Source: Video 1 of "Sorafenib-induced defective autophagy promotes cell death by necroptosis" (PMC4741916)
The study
The authors treat human prostate cancer cell lines with sorafenib, a multi-tyrosine kinase inhibitor, and study autophagy and cell death. DU145 cells lack expression of the autophagy protein Atg5; PC3 cells, which express it, are used for comparison.

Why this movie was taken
It is cited with a second video where the authors look for autophagosome-like structures in living DU145 cells. The cells stably express GFP-LC3 (green), a reporter of the autophagy protein LC3: spread signal is LC3 not gathered on structures, bright foci are usually read as autophagic vesicles. It is not stated which video is sorafenib-treated (20 µM in the study) and whether one is an untreated control, so the treatment here is unsure. Confocal microscopy, single panel; the methods mention a mitochondrial dye, but only green is seen in the frames checked. 13 frames, printed clock 0h to 12h, about one image per hour. No scale bar seen.

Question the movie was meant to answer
How is GFP-LC3 distributed in these cells over time, and does its distribution or the cells' shape change?

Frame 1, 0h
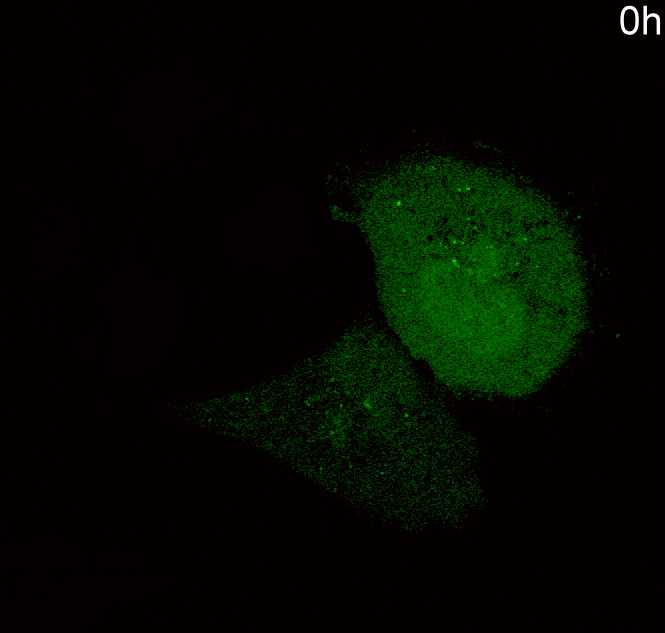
Two DU145 prostate cancer cells lie side by side, and in both most of the GFP-LC3 is still soluble. In cells with intact autophagy, the Atg12–Atg5–Atg16L1 complex helps attach LC3 to phosphatidylethanolamine on growing autophagosome membranes, so the diffuse reporter gathers into foci. DU145 cells lack Atg5, so this step should be largely blocked, and the movie asks whether LC3 gathers on structures anyway and whether the cells change shape. Whether sorafenib is present here is not known.

The upper cell carries much more reporter than its neighbour, probably because stable expression varies between cells. Its signal fills the cytoplasm and is strongest in a broad rounded region that is probably the nucleus, which soluble GFP-LC3 is known to enter. Small dark vesicles or droplets beside this region exclude the reporter. A few small foci sit among them and elsewhere in the cytoplasm, and the dimmer cell has some too. Without Atg5, these foci cannot be taken as autophagosomes; they could be protein aggregates containing LC3, or LC3 on membranes reached by another route.

Both cells look attached and spread: the upper one is broad with thin, ragged margins, while the lower one tapers to a long tip, with no rounding or blebbing that would suggest death.

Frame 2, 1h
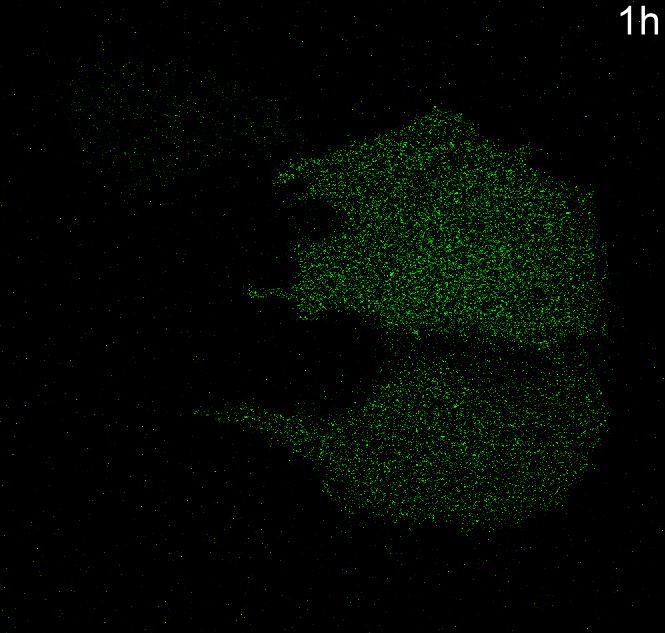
Both cells stay attached and change shape within the hour, as motile cells do, while GFP-LC3 remains mostly diffuse. The lower cell's body spreads broadly along its neighbour and into ground that the neighbour's withdrawing lower margin has given up, away from its pointed tip, which has thinned into a tail that stays almost in place. That is the shape of a cell advancing at a broad front with its rear still anchored, probably by actin-driven spreading. The upper cell's side toward the tail carries blunt and thin projections with concave edges between them, as if held at separate adhesions. Both outlines cover about a third more area than at 0h, but part of this could come from a focal plane nearer the substrate, because the bright nuclear region and hazy margins of 0h are gone together.

The nucleus, dark vesicles and foci can no longer be told apart, but the image is now much noisier, so this is not evidence that the foci dissolved, and the new speckle is not autophagic puncta. A third, very weakly expressing cell is now faintly detectable nearby. Neither main cell has rounded up or blebbed.

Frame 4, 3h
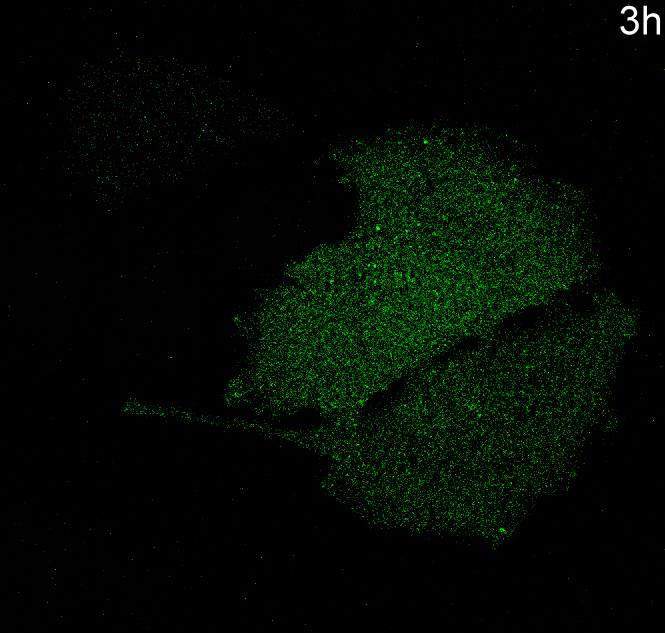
The upper cell redirects its spreading toward its neighbour's tail. It first pushes out a blunt lobe, which then widens into a broad sheet by 3h, while its opposite side recedes slightly. The deep concave edges fill in on the advancing side but persist behind it, as expected if actin-driven protrusion advances between adhesions while tension pulls the unattached edge inward. The lower cell reshapes alongside it, so their facing margins now run obliquely with only narrow gaps; GFP-LC3 alone cannot show whether they form junctions.

The lower cell's tail reaches clearly farther out by 2h than at 0h or 1h, then nearly holds its length while its shaft thins; at 2h and 3h its end carries more reporter than its shaft. No reporter showed along this path at 1h, so noise alone did not hide the longer tail, though a focus change could have. This weakens my reading of it as only an anchored trailing rear: its end was probably protruding, with the shaft drawn thinner behind it.

GFP-LC3 stays mainly diffuse. A few foci are resolvable again in the upper cell's interior, so the earlier loss was probably one of detection; noise prevents saying they have increased. All three cells remain spread, without blebbing.

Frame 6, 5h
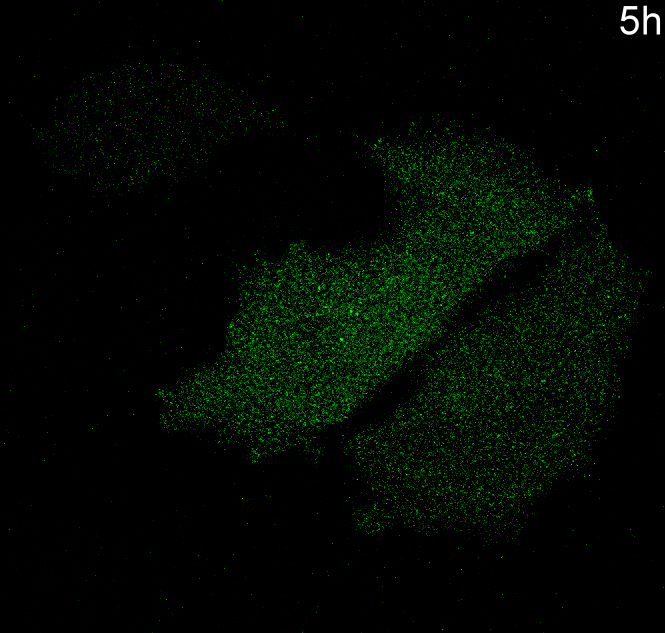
The two main cells are now sliding past each other in opposite directions, each moving into space the other leaves. The lower cell's long tail is gone by 4h, and its tapered corner has pulled in by 5h while its opposite end spreads up beside its neighbour. Although its end had been extending earlier, the tail now behaves as a trailing rear: its adhesion probably released and actomyosin tension drew it in, within an hour.

By 4h the upper cell withdraws its side away from the tail, leaving faint material at its old edge, and extends a pointed lobe into the tail's former territory, which has widened by 5h. The withdrawal is not lasting: by 5h the retreating corner is drawn out again to about where that material lay and meets or nearly meets the lower cell. The material was therefore probably retraction fibres, or a thin margin still attached, that guided the edge back. The gap along the cells' facing sides widens, leaving contact possible only at the ends, so they show no continuous junction.

GFP-LC3 stays mainly diffuse. A few foci persist in the upper cell's interior without clear accumulation, and a bright one near its margin at 4h is not seen at 5h. Nothing suggests death; these are motile cells.

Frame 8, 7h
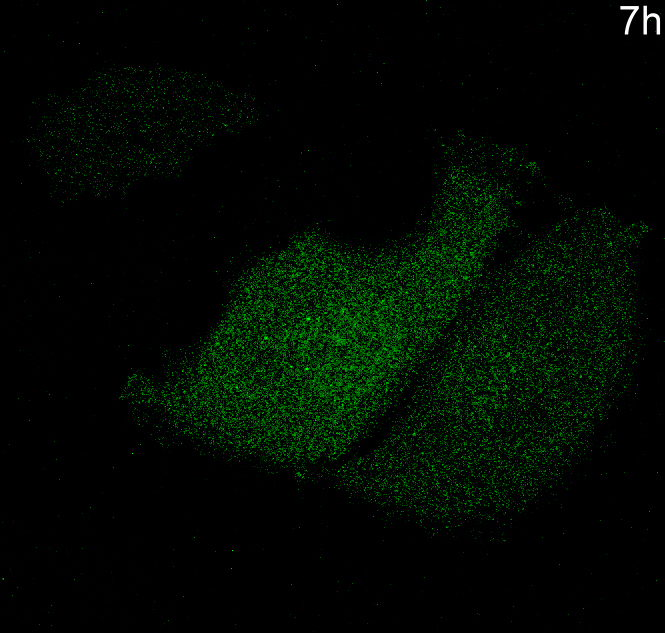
The brighter upper cell is now polarizing: it pulls in its far lobe while extending its opposite tip. By 6h that lobe's outer corner has withdrawn, leaving faint material behind, probably retraction fibres; by 7h the broad sheet is a narrow neck with a thin, dim, ragged end still attached. This is what a rear under actomyosin tension looks like before its last adhesions release, though it has not detached yet.

The lower cell has mostly stopped sliding and reshapes in place, so the opposed movement I described at 5h has become one-sided. It spreads slightly toward its neighbour's tip, and the cells come close or touch there, while their apparent contact at the other end opens into a notch, so any contact seems transient.

GFP-LC3 remains diffuse. The upper cell's interior brightens broadly, probably from a thicker cell body or the nucleus, and the few foci show no clear increase. All three cells stay spread, without blebbing.

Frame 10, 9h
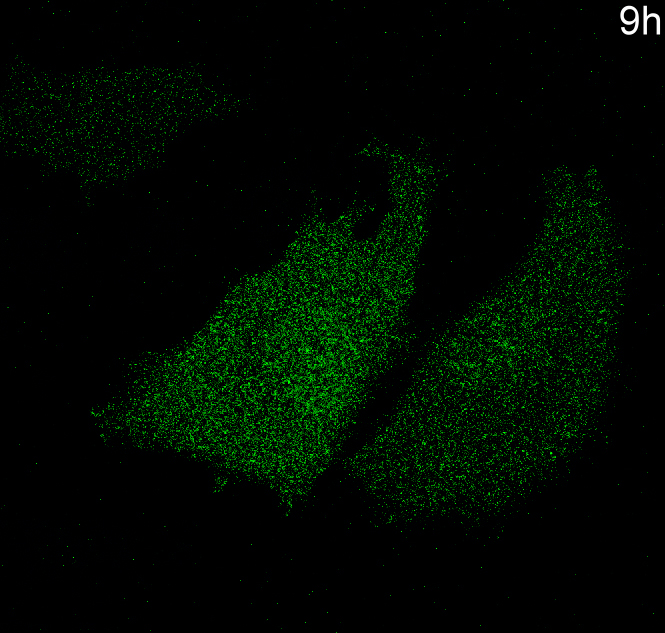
The upper cell swings its far lobe toward its own free side but keeps it attached: by 9h the neck is little more than half as wide as at 7h and ends in a small fork. The old end adhesions have probably been released or replaced, so the complete rear detachment I expected at 7h has not come. The opposite tip gains little ground once the shift it shares with the third cell is allowed for, which could be stage drift, so the change is mainly at the neck. Pointed projections with concave edges reappear along the margin, as under tension between adhesions.

The lower cell narrows its end beside the neck into a blunt lobe, opening a wide gap there, while its other end still lies close to its neighbour.

At 8h a rounded, brighter region appears inside each main cell as the thin margins fade, and both outlines shrink by about a fifth, then recover by 9h. Focus probably moved higher, so the neck's short, faint look at 8h is not a retraction. This supports the nuclear reading of the 7h brightening. GFP-LC3 otherwise stays diffuse: a few foci lie near the upper nucleus, and the coarser speckle at 9h also rises in the background. No blebbing appears.

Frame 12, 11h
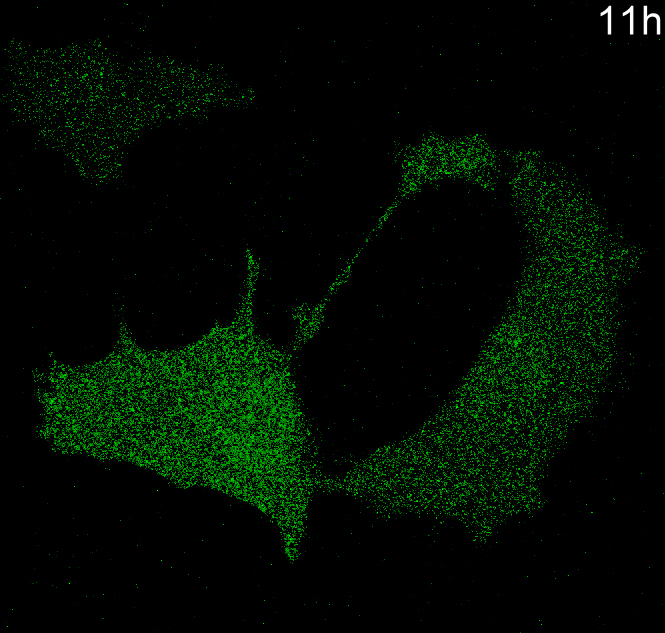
The brighter upper cell is being stretched between two attached ends. Its body moves away from its neighbour and its front widens from a tip into a blunt edge, while the neck thins to a strand by 10h and a long, straight thread by 11h, as under tension. Instead of collapsing, the far end spreads from a fork into a broad pad reaching almost to the neighbour's end. This corrects my reading of it as simply a rear: it now behaves like a second, competing front. The thread is still joined to the body by a narrow base at 11h, with a branched swelling just beyond it and a smaller one farther along; its faintest stretch lies between that one and the pad.

Concave edges between thin spikes on the body suggest contraction between remaining adhesions. The lower cell bends into a crescent, joined to its neighbour's body only by a thin bridge or contact. The third cell, compact at 8h, also remodels: it extends a lobe that is clear by 10h, so shape change is not limited to the stretched pair.

GFP-LC3 is diffuse even in the pad, consistent with soluble reporter in cytoplasm. The body's brighter region is probably nucleus or thicker cytoplasm; no clear puncta accumulate, and no cell rounds up or blebs.

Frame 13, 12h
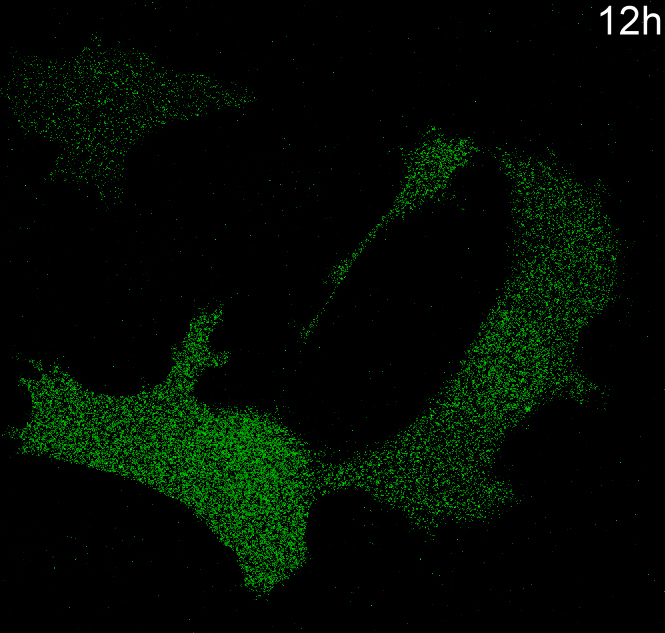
The brighter upper cell seems to have torn in two: its far pad and thread now look like a separate piece of cytoplasm, while the body moves away and opens a gap with no detectable reporter. The thread's free end stays near its former base, and the thread remains straight, so it is probably still adherent or held by a tether too thin to detect. The swelling near the base has largely emptied, while the smaller one farther along, still in about the same place, has nearly doubled its signal. Some cytoplasm probably moved along the thread, but the thread as a whole holds less reporter, so some may have returned to the body before the break. The pad contracts into a compact wedge but keeps diffuse reporter, suggesting that its membrane resealed. It probably lacks a nucleus. Migrating cells that fail to release their rear are known to elongate and fragment in other settings (PMC7842913).

The body keeps remodelling, with a thick branched protrusion where thin spikes stood and its lower spike now a broad lobe. The bridge to its neighbour widens but carries about the neighbour's reporter level, so it is probably mostly the neighbour's process; the neighbour's outer margin retracts into concave edges.

GFP-LC3 remains diffuse, with no clear puncta accumulating by 12h, though noise could hide small ones. This tearing looks like motility under tension, not apoptotic fragmentation: no cell rounds up or blebs.

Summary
These DU145 cells lack Atg5, which normally helps attach LC3 to autophagosome membranes, and their GFP-LC3 stays mostly diffuse while the cells crawl and change shape. At 0h two spread cells carry a few foci. By 3h the brighter cell spreads into a broad sheet beside its neighbour, whose narrow tail lengthens by 2h and is gone by 4h, and the two slide past each other until about 5h. From 6h the brighter cell draws its far lobe into a neck. By 11h two attached ends stretch it, joined by a thread. At 12h the pad and thread look separated from the body, while a narrow bridge or contact joins the body to the neighbour. Actin-driven protrusion, actomyosin tension and adhesion turnover probably produce these changes, though none is labelled. A third, weakly expressing cell also stays spread and extends a lobe by 10h. No cell visibly rounds up or blebs.

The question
GFP-LC3 is mainly diffuse throughout, with a few foci clearest at 0h and some still resolvable around 3h to 5h; they do not accumulate by 12h. Cell shape does change strongly, from broad and spread (0h, 3h) to necked (7h, 9h) and stretched or torn (12h). The companion video of the same line gives a useful comparison: in its dimmer cell, large bright foci build up from about 7h to 8h, and its brighter cell rounds at 7h and is replaced by two cells at 8h, probably a division; these later carry bright clusters and dark vacuole-like spaces. Image noise is similar in the two, so large foci of that kind would have been seen here; small puncta, or foci outside the focal plane, could still be missed.

Neither video names its treatment. If only one received sorafenib, the companion is the likelier, but that is a guess from a few cells, so neither the diffuse reporter nor the shape change here can be assigned to the drug or its absence. Other work found no induced LC3 lipidation or puncta in DU145 cells with cucurbitacin E (PMC4430304), and no autophagy activation with trehalose or rapamycin (PMC6117300). The foci therefore cannot be called autophagosomes from GFP-LC3 alone.

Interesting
1. The brighter cell probably sheds a piece of cytoplasm (12h), which keeps reporter and probably lacks a nucleus. It could reflect adhesion outlasting the connecting thread. I am fairly confident of separation, since the gap holds no detectable reporter, but a tether may be undetectable. Membrane and nuclear dyes with faster z-stacks would test this; myosin inhibition would test the role of tension.

2. The bridge at 11h and 12h joins bodies whose brightness stays about twofold apart across that hour, and it carries the dimmer cell's reporter level. Open continuity should tend to equalise soluble GFP-LC3, so contact by the dimmer cell's process, or a very restricted opening, seems likelier. My confidence is moderate; membrane labelling and photobleaching one cell would test it.

3. At 0h several foci in the brighter cell lie among dark vesicles that exclude the reporter. LC3 might be on or near endolysosomes or droplets, or in aggregates; my confidence in any link is low. LAMP1 and lipid-droplet labels, p62 staining, lipidation-defective LC3-G120A and Atg5 re-expression could distinguish these, and would also show what the larger foci in the companion video are.

